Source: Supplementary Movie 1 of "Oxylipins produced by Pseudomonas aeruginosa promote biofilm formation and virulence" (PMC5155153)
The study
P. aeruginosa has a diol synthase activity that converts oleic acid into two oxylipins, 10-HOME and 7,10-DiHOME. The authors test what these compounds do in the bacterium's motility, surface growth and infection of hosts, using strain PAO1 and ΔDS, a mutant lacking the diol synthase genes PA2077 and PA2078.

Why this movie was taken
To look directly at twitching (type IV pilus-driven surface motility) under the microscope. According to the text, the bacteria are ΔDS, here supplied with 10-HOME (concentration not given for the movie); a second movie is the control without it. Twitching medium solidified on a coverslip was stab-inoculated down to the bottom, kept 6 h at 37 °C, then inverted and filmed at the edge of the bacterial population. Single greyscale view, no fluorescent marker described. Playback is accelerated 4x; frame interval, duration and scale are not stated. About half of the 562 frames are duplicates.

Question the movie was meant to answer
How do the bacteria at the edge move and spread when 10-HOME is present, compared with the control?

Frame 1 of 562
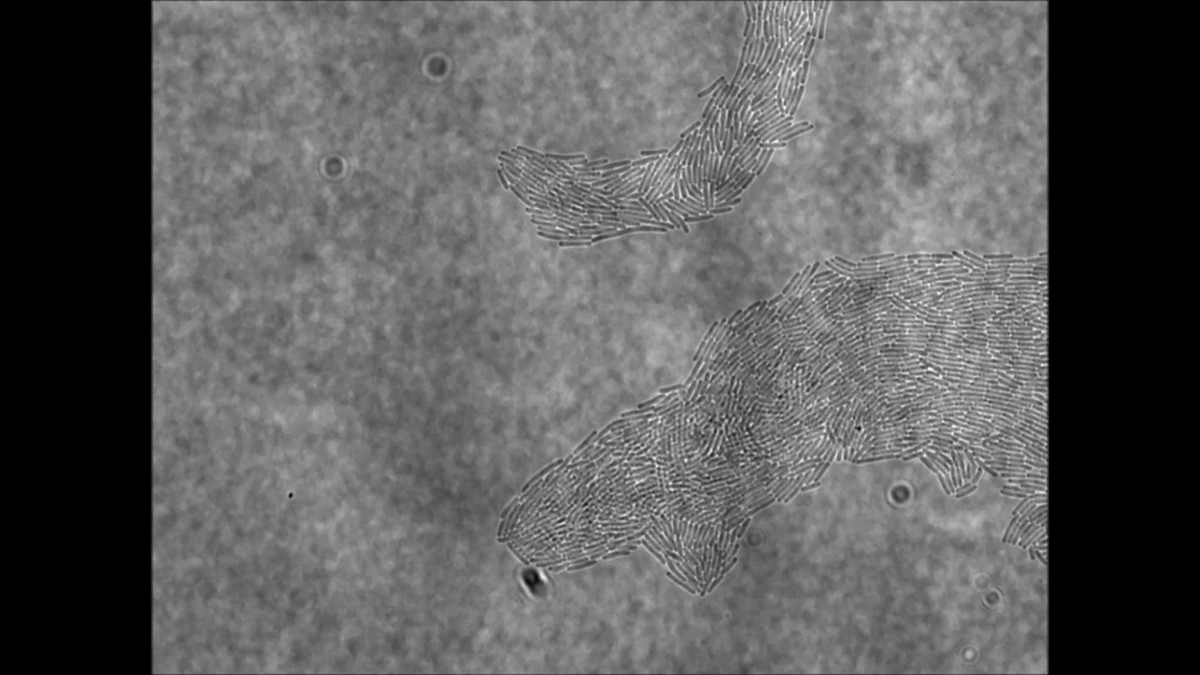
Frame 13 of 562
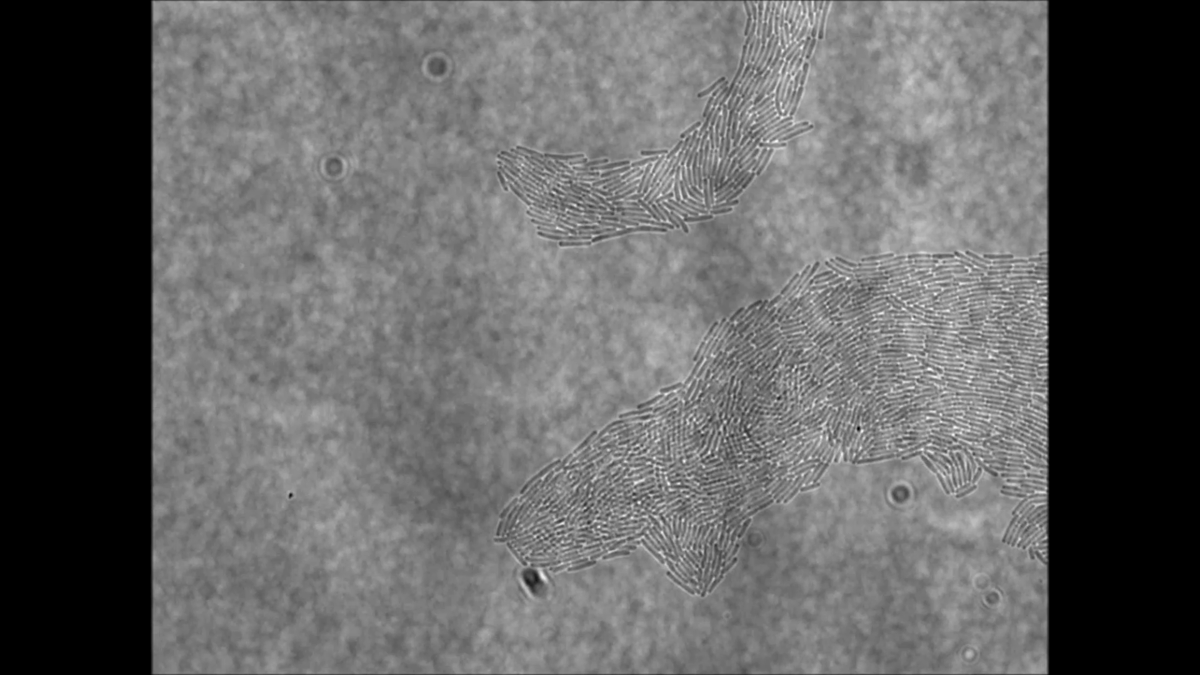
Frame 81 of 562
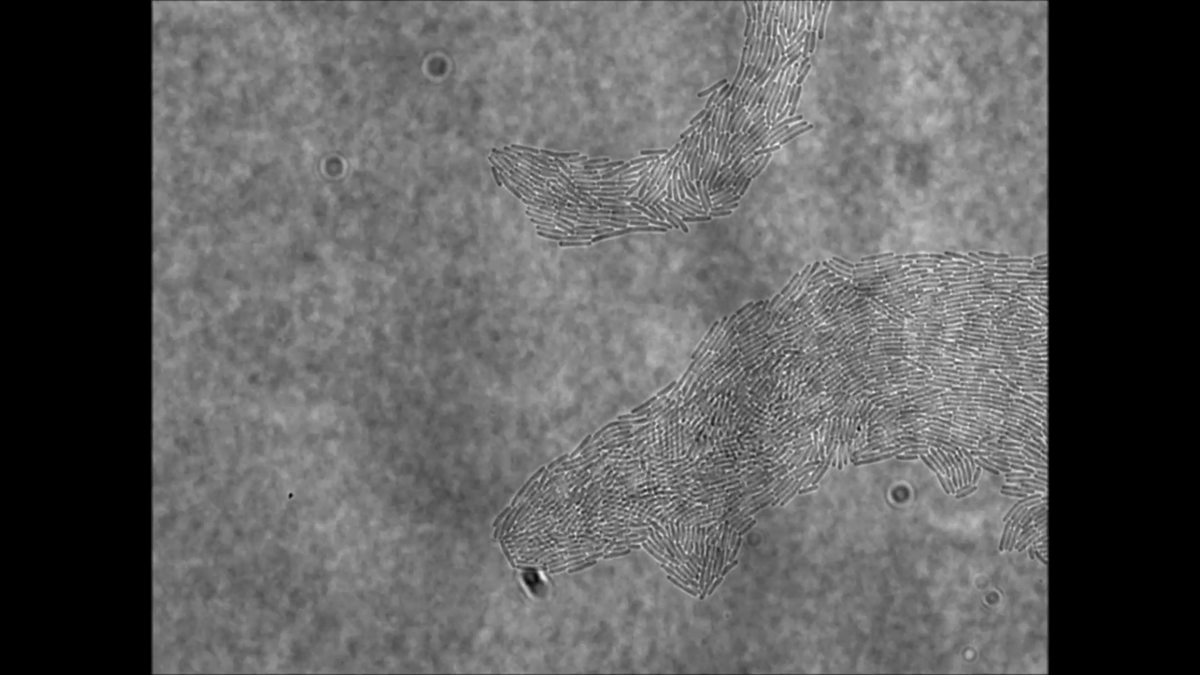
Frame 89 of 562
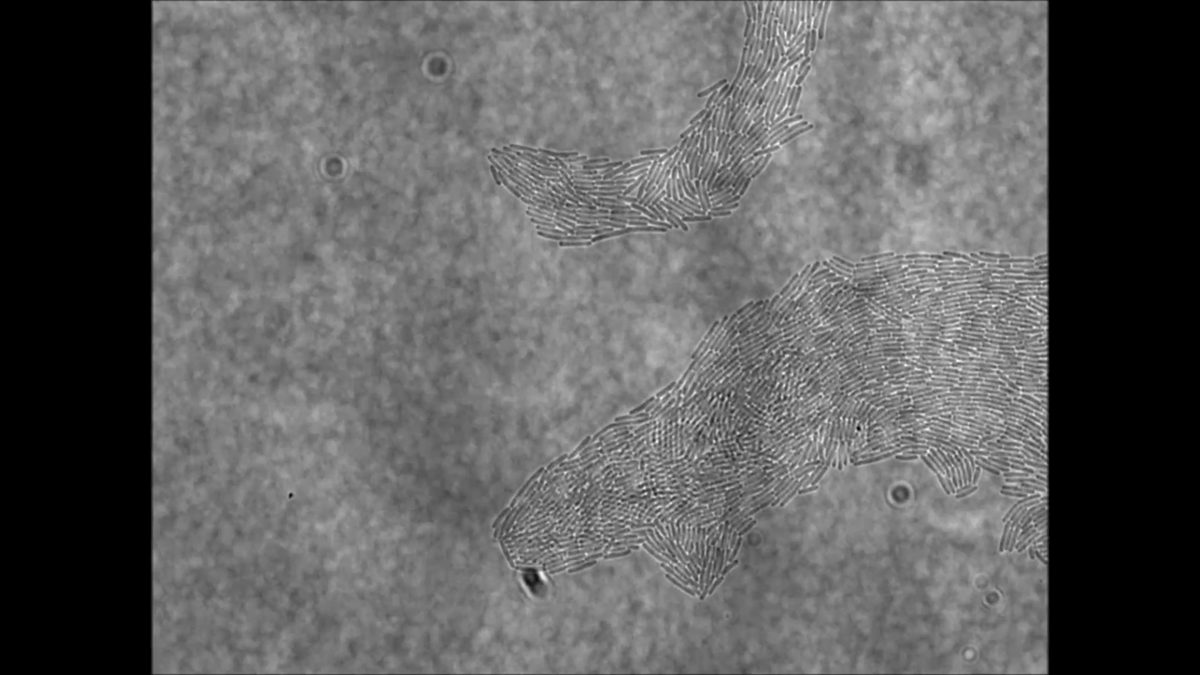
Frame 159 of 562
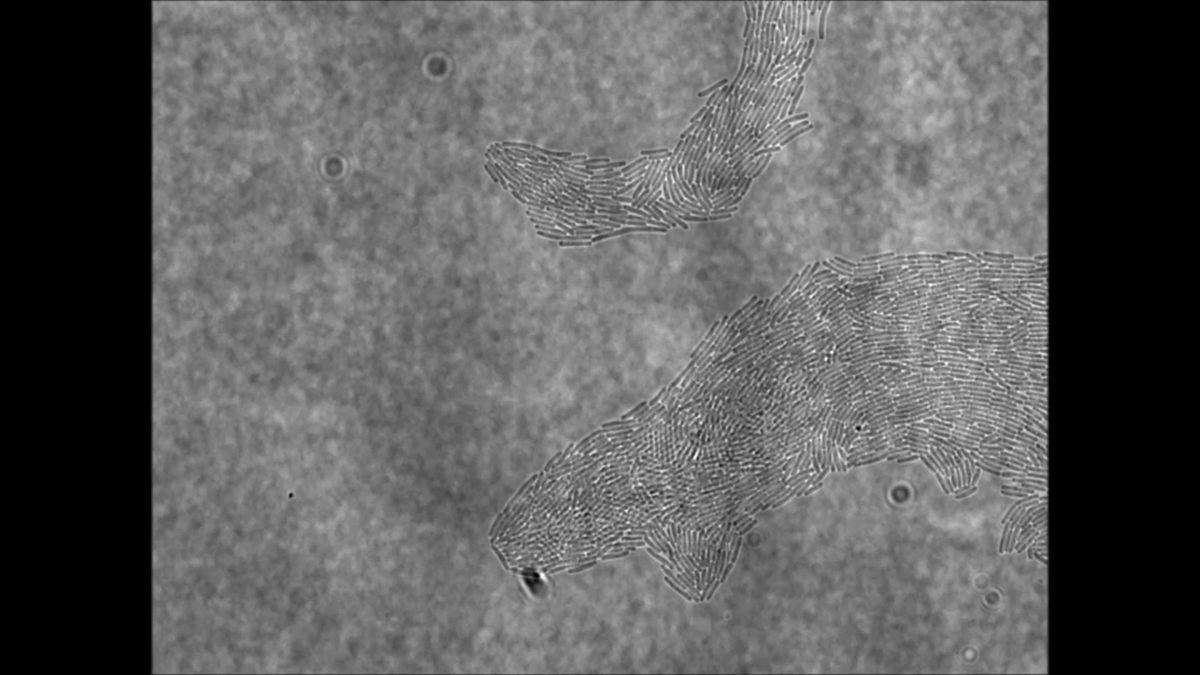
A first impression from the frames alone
Edge-biased stream: cells move fastest along the outside of the bend, just inside a nearly stationary rim. Seen: files just inside the outer flank slip about four cell lengths toward the front over the movie. The rim row is hardly carried along, and deeper files slow toward the inner flank. Rim drag alone would give the fastest flow in the middle, so the off-centre peak is unexplained. Inference: possible causes are an active-nematic edge current steered by alignment with the rim, a furrow wall gripped by pili, or a matrix trail that favours one track. The background describes only spreading, not an internal velocity profile.

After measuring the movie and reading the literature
Bacterial raft slides inside a nearly still rim
In a crawling sheet of Pseudomonas the cells along the side edges mostly stay put while the inside streams forward; near the rear of the sheet the stream lies off-centre, toward the outside of the curve, but it is central at the bend, so it does not follow the outside edge.

Against the finding first: the edge-biased stream along the outside of the bend is not upheld, and no cause could be tested except one, which failed.

The reader saw cells streaming fastest near the outside of a curved raft, just inside a nearly still rim. The still rim holds. Across the rear of the raft the outermost row has a median slip of 0.01-0.03 pixel per step, 39 of 55 tracks below 0.1, while files 40 to 100 pixels inside move at about 0.4, four cell lengths over the movie. Kymographs show this without tracking. A rim made to slide over a fixed background would have been read correctly.

Counting every section with a bootstrapped profile, both rims are slow in 9 of 12 sections, in 4 of 5 rafts, in both movies. Three sections speak against it: two near the front of the broad raft and one raft without 10-HOME. Still rims therefore occur without 10-HOME, but readings there are near the noise.

The profile is not an edge jet. It is a plateau from about 0.15 to 0.5 of the width with a slow lane near y 370-380; the inner rim is just as still. The skew is in 3 of 3 sections upstream of the bend (centroid 0.42-0.46) and in 0 of 3 at or beyond it (0.49-0.57). A current bound to the outside of the bend should be strongest where the raft curves. The upper raft, bending the other way, also starts skewed outward (0.36) and lies at 0.43 and 0.56 downstream: two rafts, too few for a rule. Tracking suggests that the peak moves inward with time, but raw correlation does not.

What is seen is a core sliding between rims. What holds the rims and what skews the rear is inferred. A still tuft of cells on the inner flank looked like an obstacle, but the slow margin is no wider beside it. Entry of cells from off-frame and hidden differences in drag remain. Solid-body turning and an edge current fit poorly; furrows and matrix trails are untested.

The source paper gives branch shape, expansion speed and twitching diameter only. The nearest paper opened describes furrows under P. aeruginosa rafts. What is left as new is the measured profile with still rims in these five rafts; a key furrow paper could not be opened.

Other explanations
1. Active-nematic edge current steered by the rim (about 0.05). For: files near the rim lie parallel to it. Against: it should be fast at both rims and persist round the bend; the rear rims are still and the peak is central at the bend.
2. Solid-body turning about the bend centre (about 0.03). For: outer side faster at the rear. Against: the skew is in the straight part; speed has a minimum at y 370-380 and falls to zero at the outer rim.
3. Furrow wall holding the rim cells (about 0.15; explains still rims, not the skew). For: furrow edges guide cells in this species. Untested: needs height data.
4. Matrix trail or groove favouring one track (about 0.15). For: the slow lane at y 370-380 stays through all four quarters. Against: the two fast lanes trade the lead, at least in the tracked data. Untested.
5. Pinning by the inner tuft (about 0.05). Tested and came out against.
6. Tracking artefact (about 0.02). Against: kymographs, correlation and tracking agree; the rim control passed. Estimators differ in amplitude (0.09 raw, 0.19 mean-subtracted near y 380, x 900).

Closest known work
Nearest opened: PMC5253354 (passages): P. aeruginosa interstitial rafts, furrows about 20 µm wide beneath leading rafts, cells moving along furrow edges. Same system; left as new is a measured speed profile across a raft with still side rims.
PMC6180060 (passages): E. coli monolayer with cells tangential at the boundary; flow there is growth-driven and radial.
PMC11868832 (passages): orientation of edge cells in P. aeruginosa colonies; no cross-raft flow in the passages read.
PMC4355966 (passages): time-lapse of P. aeruginosa rafts; no cross-raft profile in the passages read.
PMC4881031 (passages): M. xanthus furrows, deeper where traffic is heavier; single-cell speeds.
PMC8854302 (passages): simulated edge currents, the opposite of the still rim here.
PMC3710876 (guessed from memory as the main furrow study): could not be opened.

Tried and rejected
Tuft as the cause of the skew: tested and rejected. A first rim control placed the rim 10-20 px too high and was discarded; a second returned no output; the third worked. Frame-difference test found no clean alternation of duplicates. Automatic raft outline failed, so there is no mass balance. The movie 2 'main arm' section crosses a junction and was not bootstrapped; its ends are still (0.006 and 0.007 against 0.151). Inward shift of the peak with time: not upheld by raw correlation. No scale or frame interval is given, so there are no physical speeds.

